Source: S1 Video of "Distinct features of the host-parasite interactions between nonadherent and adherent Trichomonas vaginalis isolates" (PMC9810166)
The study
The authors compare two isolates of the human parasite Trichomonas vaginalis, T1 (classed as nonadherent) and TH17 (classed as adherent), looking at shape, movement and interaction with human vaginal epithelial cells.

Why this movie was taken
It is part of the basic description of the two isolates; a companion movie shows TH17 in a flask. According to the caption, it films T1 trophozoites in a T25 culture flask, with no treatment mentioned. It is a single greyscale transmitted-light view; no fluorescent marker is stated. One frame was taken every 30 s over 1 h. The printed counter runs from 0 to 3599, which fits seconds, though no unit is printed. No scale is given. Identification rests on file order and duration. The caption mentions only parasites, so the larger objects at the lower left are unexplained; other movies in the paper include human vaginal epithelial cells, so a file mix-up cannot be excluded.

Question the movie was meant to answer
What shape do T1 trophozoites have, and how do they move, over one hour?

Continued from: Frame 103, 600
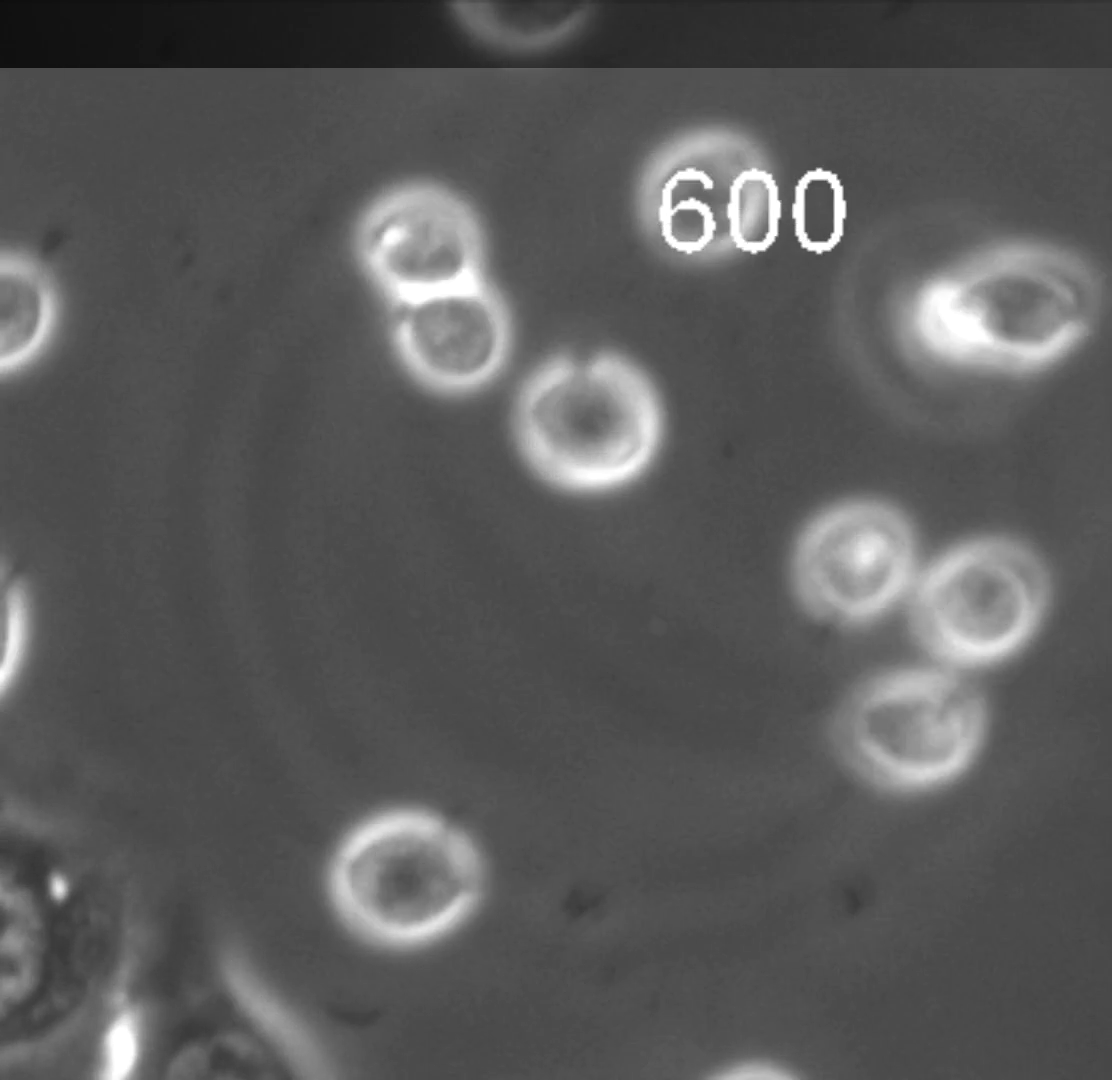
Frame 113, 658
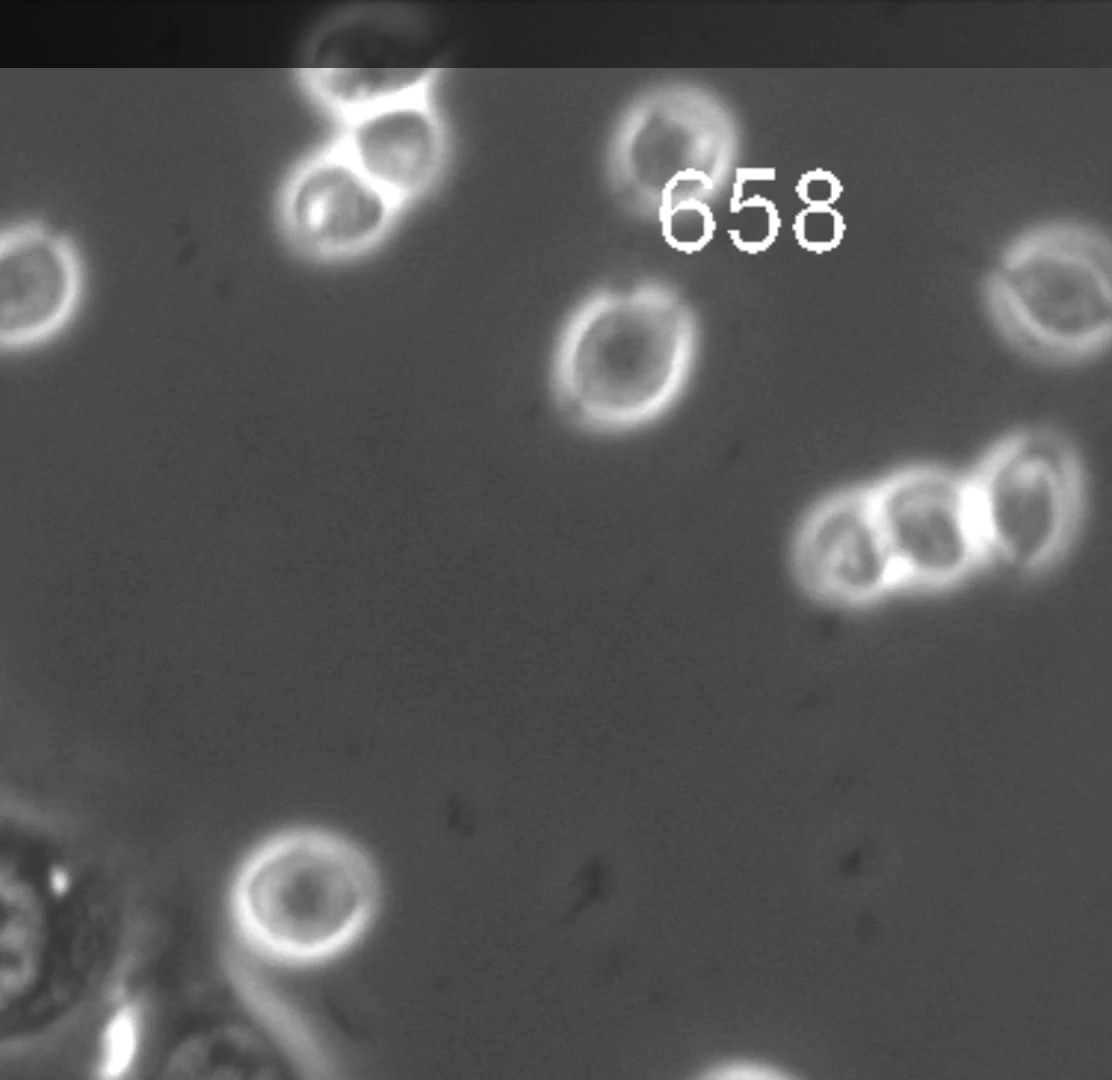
T1 trophozoites are regrouping into two chains of three, with some contacts surviving movement. The bright-seamed pair turns and moves toward the upper edge, where it meets a third cell by clock 658. Since this pair has held from 570, it supports uneven stickiness. The other trio, probably the same three cells, swings from a bent arrangement at 630 into a tighter row. Its middle cell appears to keep both neighbours, so these cells can pivot around persistent contacts, probably driven by their flagella.

The large single trophozoite turns and looks ovoid, with rim gaps at opposite ends. These may mark the flagellar pole and the rear tip of the axostyle, so a gap alone does not identify the front, as I had suggested.

The lone trophozoite, nearly still until 630, returns to the host-like process and touches or overlies its tip by 658. It stays round, so repeated contact has not yet triggered visible spreading, and the host-like cells look unchanged.

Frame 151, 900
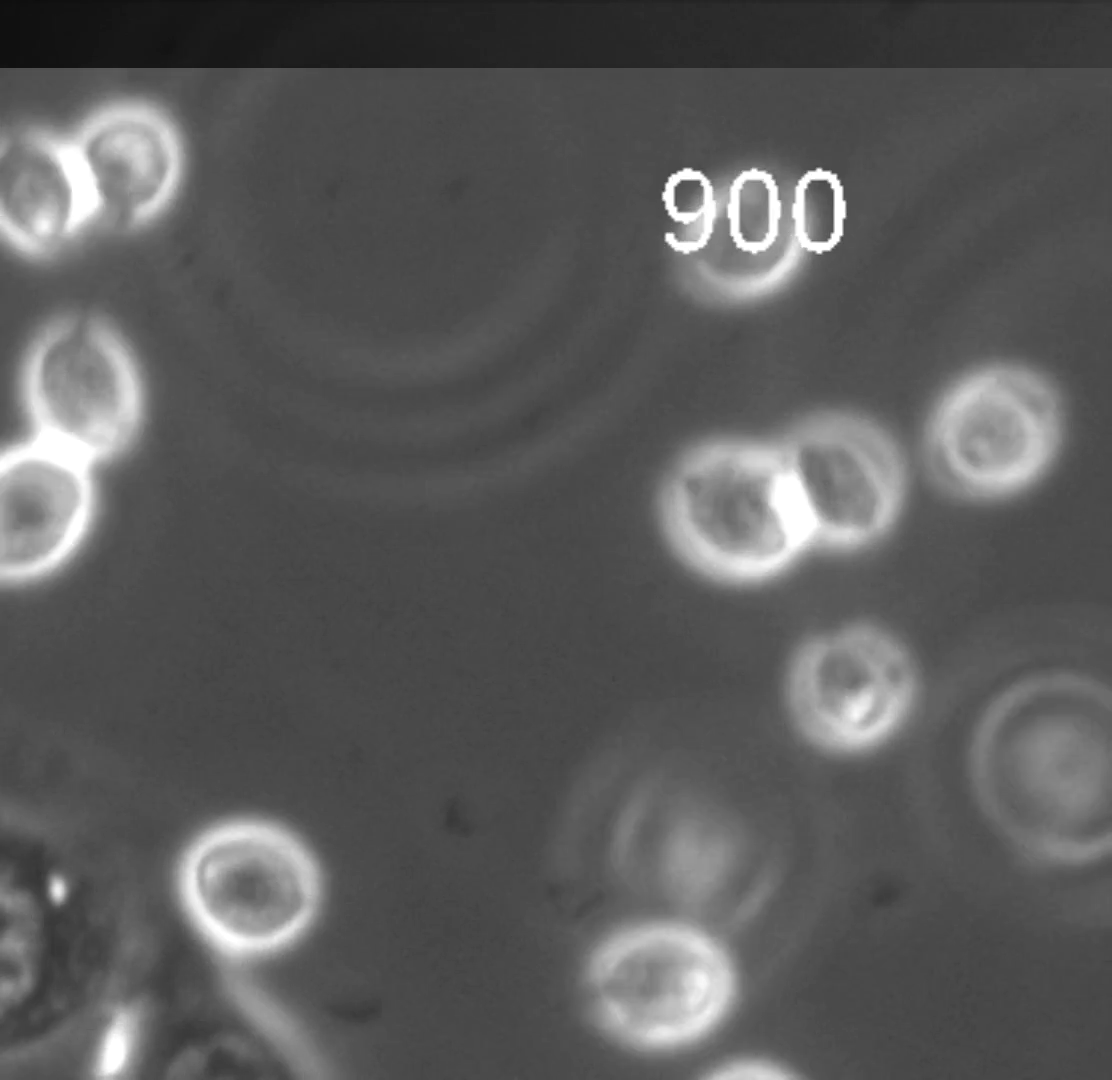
One T1 trophozoite now stays at the tip of the host-like process, the longest such contact so far. A second parasite stacks against it by clock 689 and only one remains by 718, so which cell stayed is uncertain, but from 718 through 900 the occupant shifts only slightly. This weakens my view that these touches leave no lasting attachment. Weak surface binding, perhaps flagellar snagging, could hold it, although a bright junction may be only overlapping halos. It stays round, and the host-like cells show no clear change. Another cell briefly overlies the process near 808.

Elsewhere, contacts remain reversible. By 689 the right-hand trio has shed one end cell while its other end has met a fourth parasite, so three are still linked but not the same three. That chain is loosening by 718 and gone by 748, an overlapping pair forms by 779, and its members and neighbours are separate at 808. A new bright-seamed pair is joined by 870 and still so at 900. The upper trio rotates into a triangle by 718, then shifts sideways as a looser row, fitting pivoting around uneven stickiness. Defocused spheres and rings at 900 suggest several trophozoites suspended above the floor.

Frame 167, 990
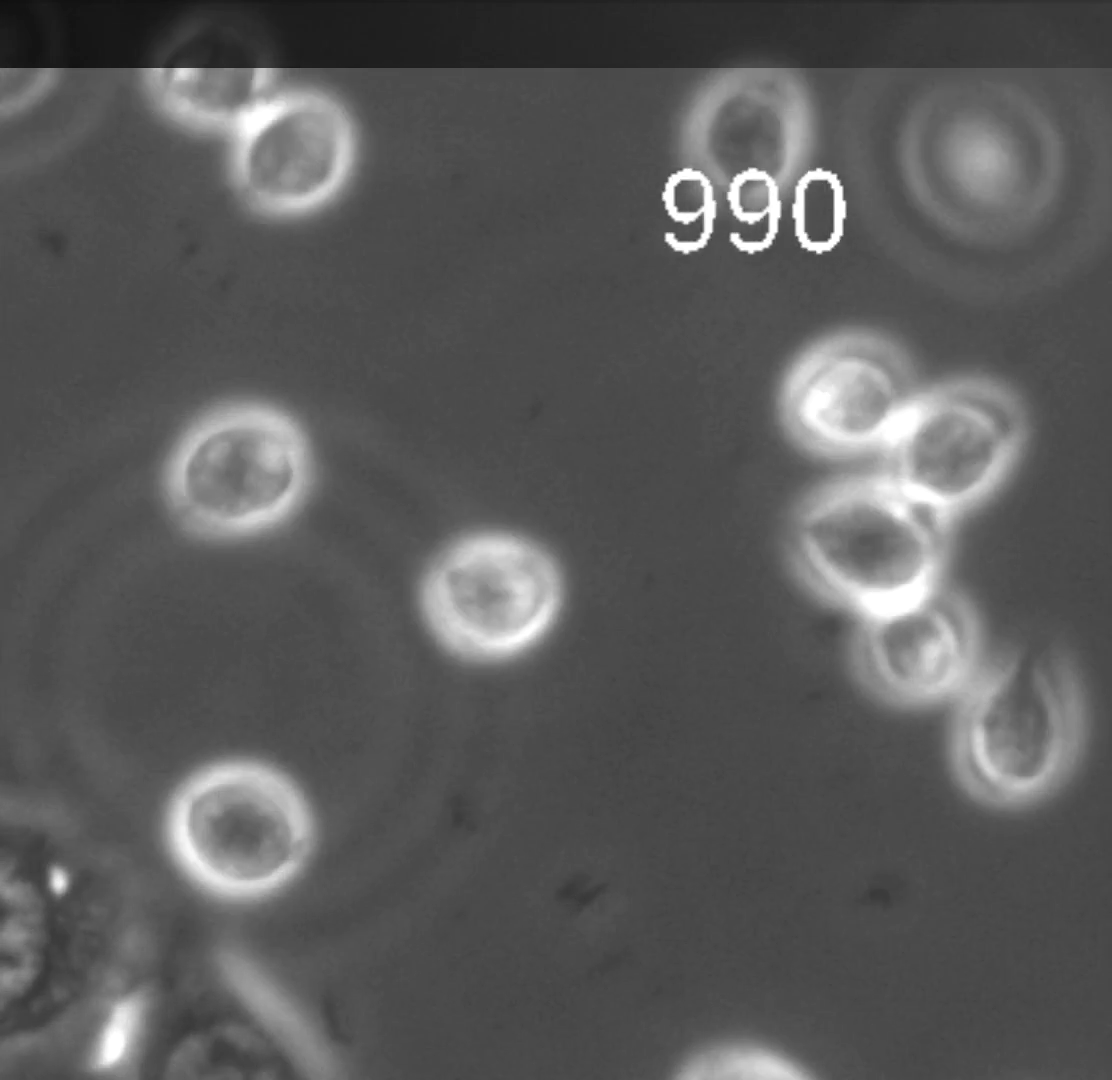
The T1 trophozoite at the tip of the host-like process lets go after its longest contact: it is still there at clock 957 but clear of the tip by 990. If the counter is in seconds, the tip was occupied for about four minutes or more, so the hold was probably weak and reversible. The cell stays round and has moved only about half a body length; the process looks unchanged.

Opposite, T1 parasites build another group. A third cell joins the bright-seamed pair by 930, a fourth by 957, and by 990 four are packed in a bent chain with a teardrop-shaped fifth beside its end. Its narrow tip coincides with a rim gap, so it is probably one pole seen side-on rather than a crawling front. Meanwhile, the upper pair rotates, parts at 957 and touches again, and the pair below it separates. Clumping and dispersal therefore run side by side, consistent with chance encounters between motile, mildly sticky cells rather than coordinated aggregation.

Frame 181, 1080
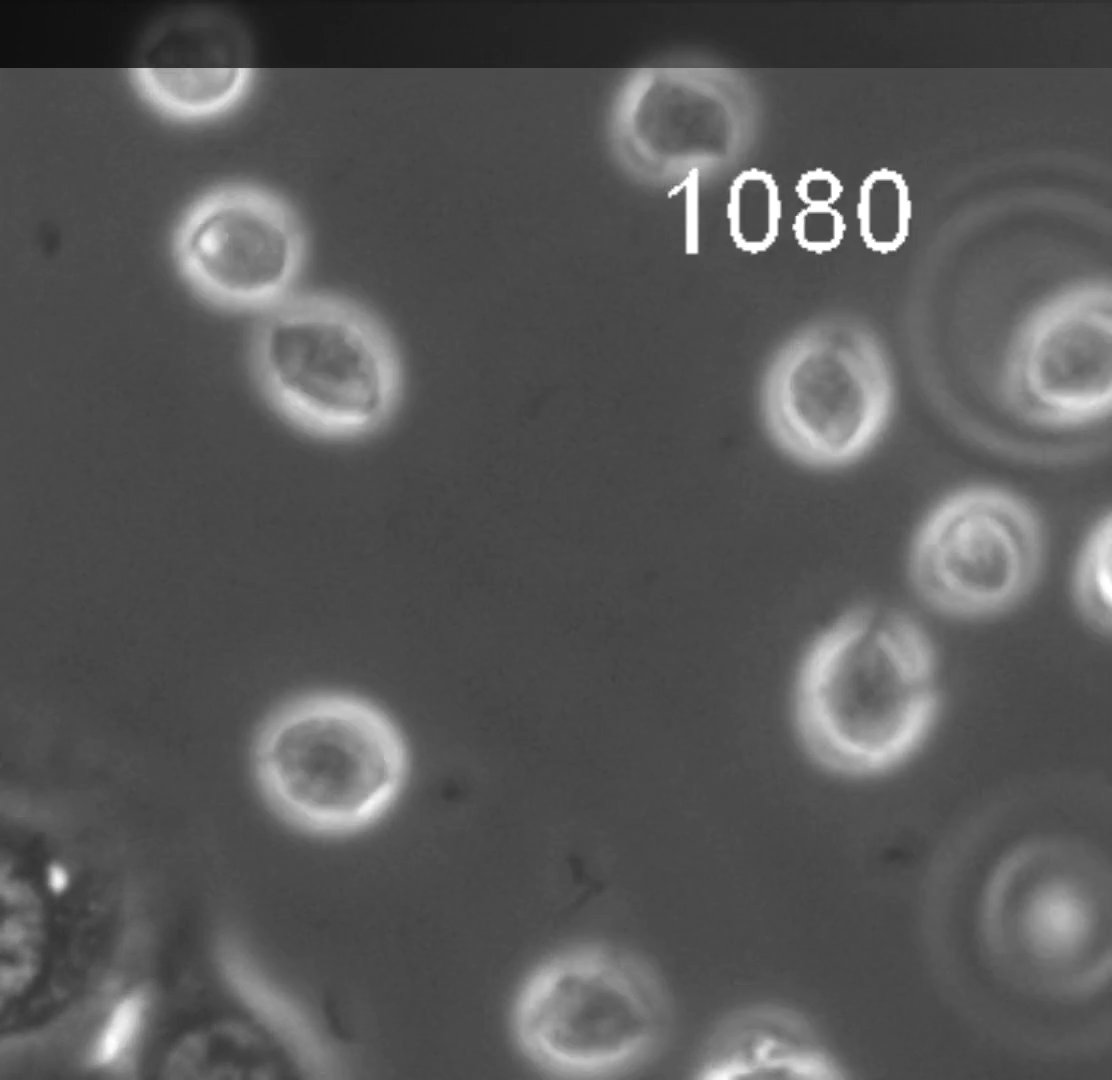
The T1 chain comes apart in stages, with one contact outlasting the others. By clock 1017 the upper cell stands alone, the second has probably moved toward the edge, and the teardrop-shaped fifth has moved off. The large cell and its small partner stay joined by a bright seam, and the small partner swings around the large one's side by 1050 before they separate by 1080. This again fits contacts that slide, then release, probably under flagellar pull.

Opposite, the upper-edge pair parts, and one member meets a formerly lone ovoid trophozoite by 1080, so pairing continues as the chain disperses.

The large cell now has two rim gaps about a quarter turn apart, so my reading of gaps as opposite poles does not fit every cell; flagella or the undulating membrane might also interrupt the halo.

The trophozoite released from the host-like process lingers nearby until 1017, then moves away, supporting reversible contact. None flattens, and the host-like cells show no clear change.

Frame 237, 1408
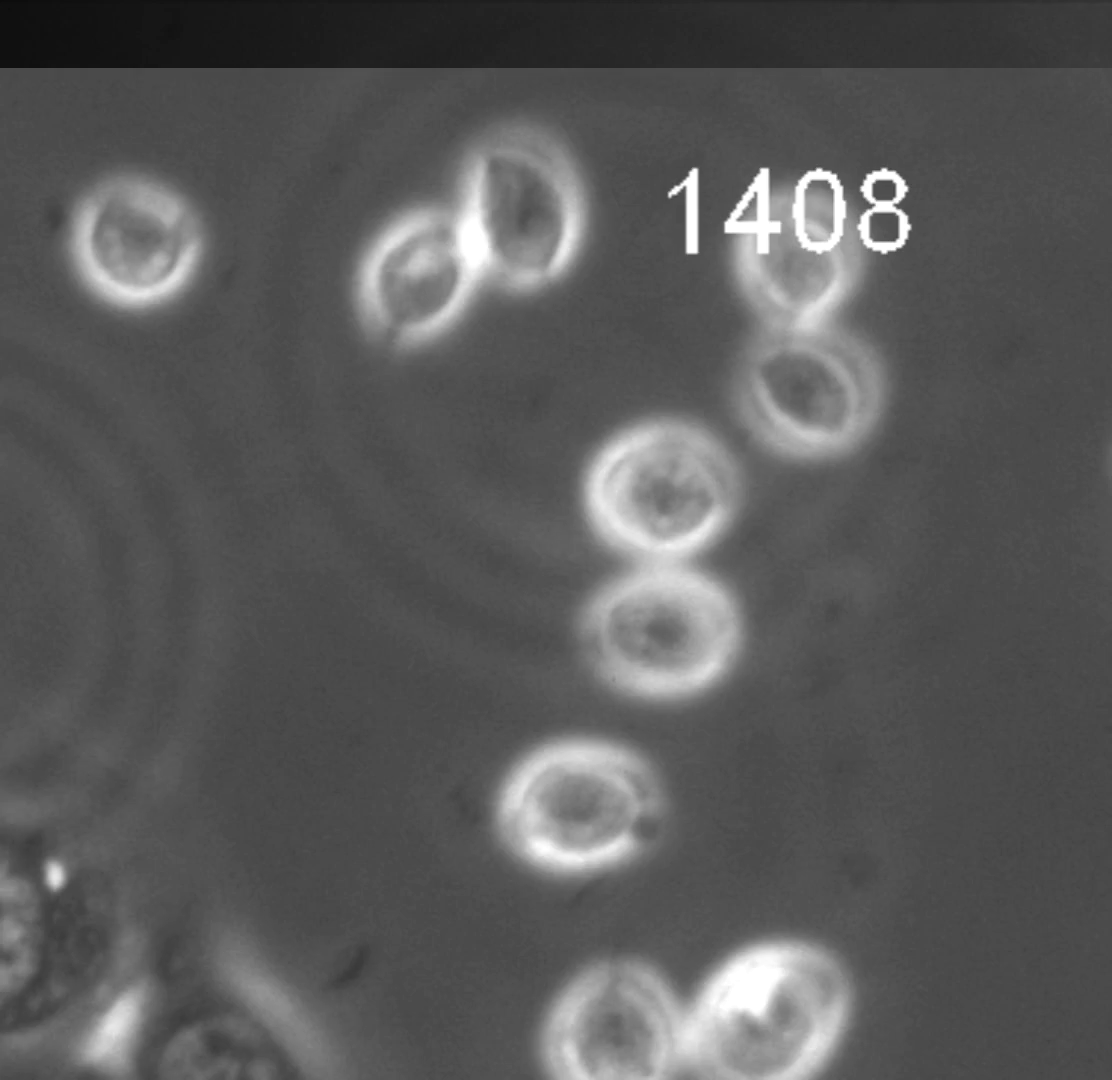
T1 trophozoites keep cycling through short-lived partnerships, and several contacts survive turning before they release. The pair left of the counter has split by clock 1109. Its upper member then joins the upper-edge cell, and these two stay together through about 1259 and are apart by 1290. The freed ovoid moves toward two others; by 1230 they form a trio with bright junctions, which bends and packs closer at 1290. By 1318 it has lost one member, while the other two probably remain paired through 1408. Pivoting around mildly sticky surfaces, probably under flagellar pull, fits this better than rigid binding.

One parasite touches or overlies the tip of the host-like process at 1170 while pressed against another trophozoite along a bright seam, and by 1198 both are clear. One member of that pair and the large trophozoite near the bottom then converge over two minutes or so and meet by 1347. By 1408 they have probably parted, and the smaller one touches a very bright cell.

The ovoid looks tapered, then rounder, which suggests turning rather than amoeboid change. No trophozoite spreads. The bright strand between the host-like cells now leans some 20 degrees more than at the start, so their edges may be slowly shifting, although a small focus change could contribute and no parasite is seen fastened there.

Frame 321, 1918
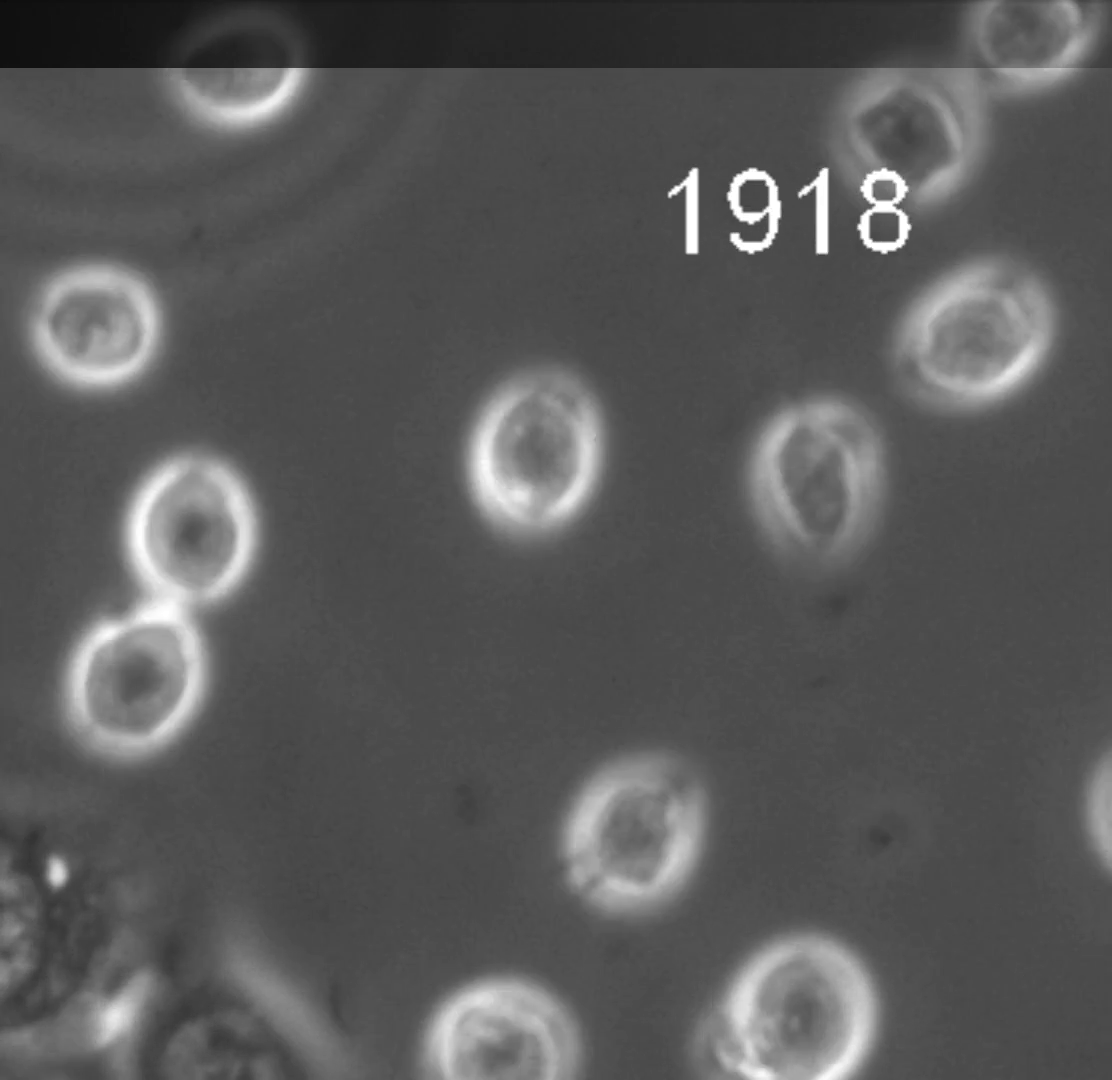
T1 trophozoites are mostly spreading apart, and the pairs that form still do not grow into a lasting clump. Two pairs near the counter are joined at clock 1500; another forms near the host-like cells by 1588 and is still joined at 1620, but by 1738 almost all the cells in view are separate. A trio has packed together by 1830 and come apart within one interval, by 1858, and by 1918 another pair has formed above the host-like cells. After about half an hour, if the counter is in seconds, weak stickiness releasing under flagellar pull still fits best, though most identities are uncertain.

One large trophozoite at the lower edge behaves differently: it hardly travels from 1408 to 1918 while its rough, notched rim shifts from one side to the other. A cell rim has been visible at nearly this place since the start, so it may be a long-term resident, pivoting while loosely held to the plastic. The rough patch could be the flagellar base or undulating membrane, or stuck material; it does not extend into a lamella.

A thin dark spike projects from another trophozoite at 1738, 1769 and 1798, pointing backward as the cell edges away. It is probably the axostyle tip, though bundled flagella could look similar.

No trophozoite flattens. None is seen lodged on the host-like process, and those cells show no abrupt change.

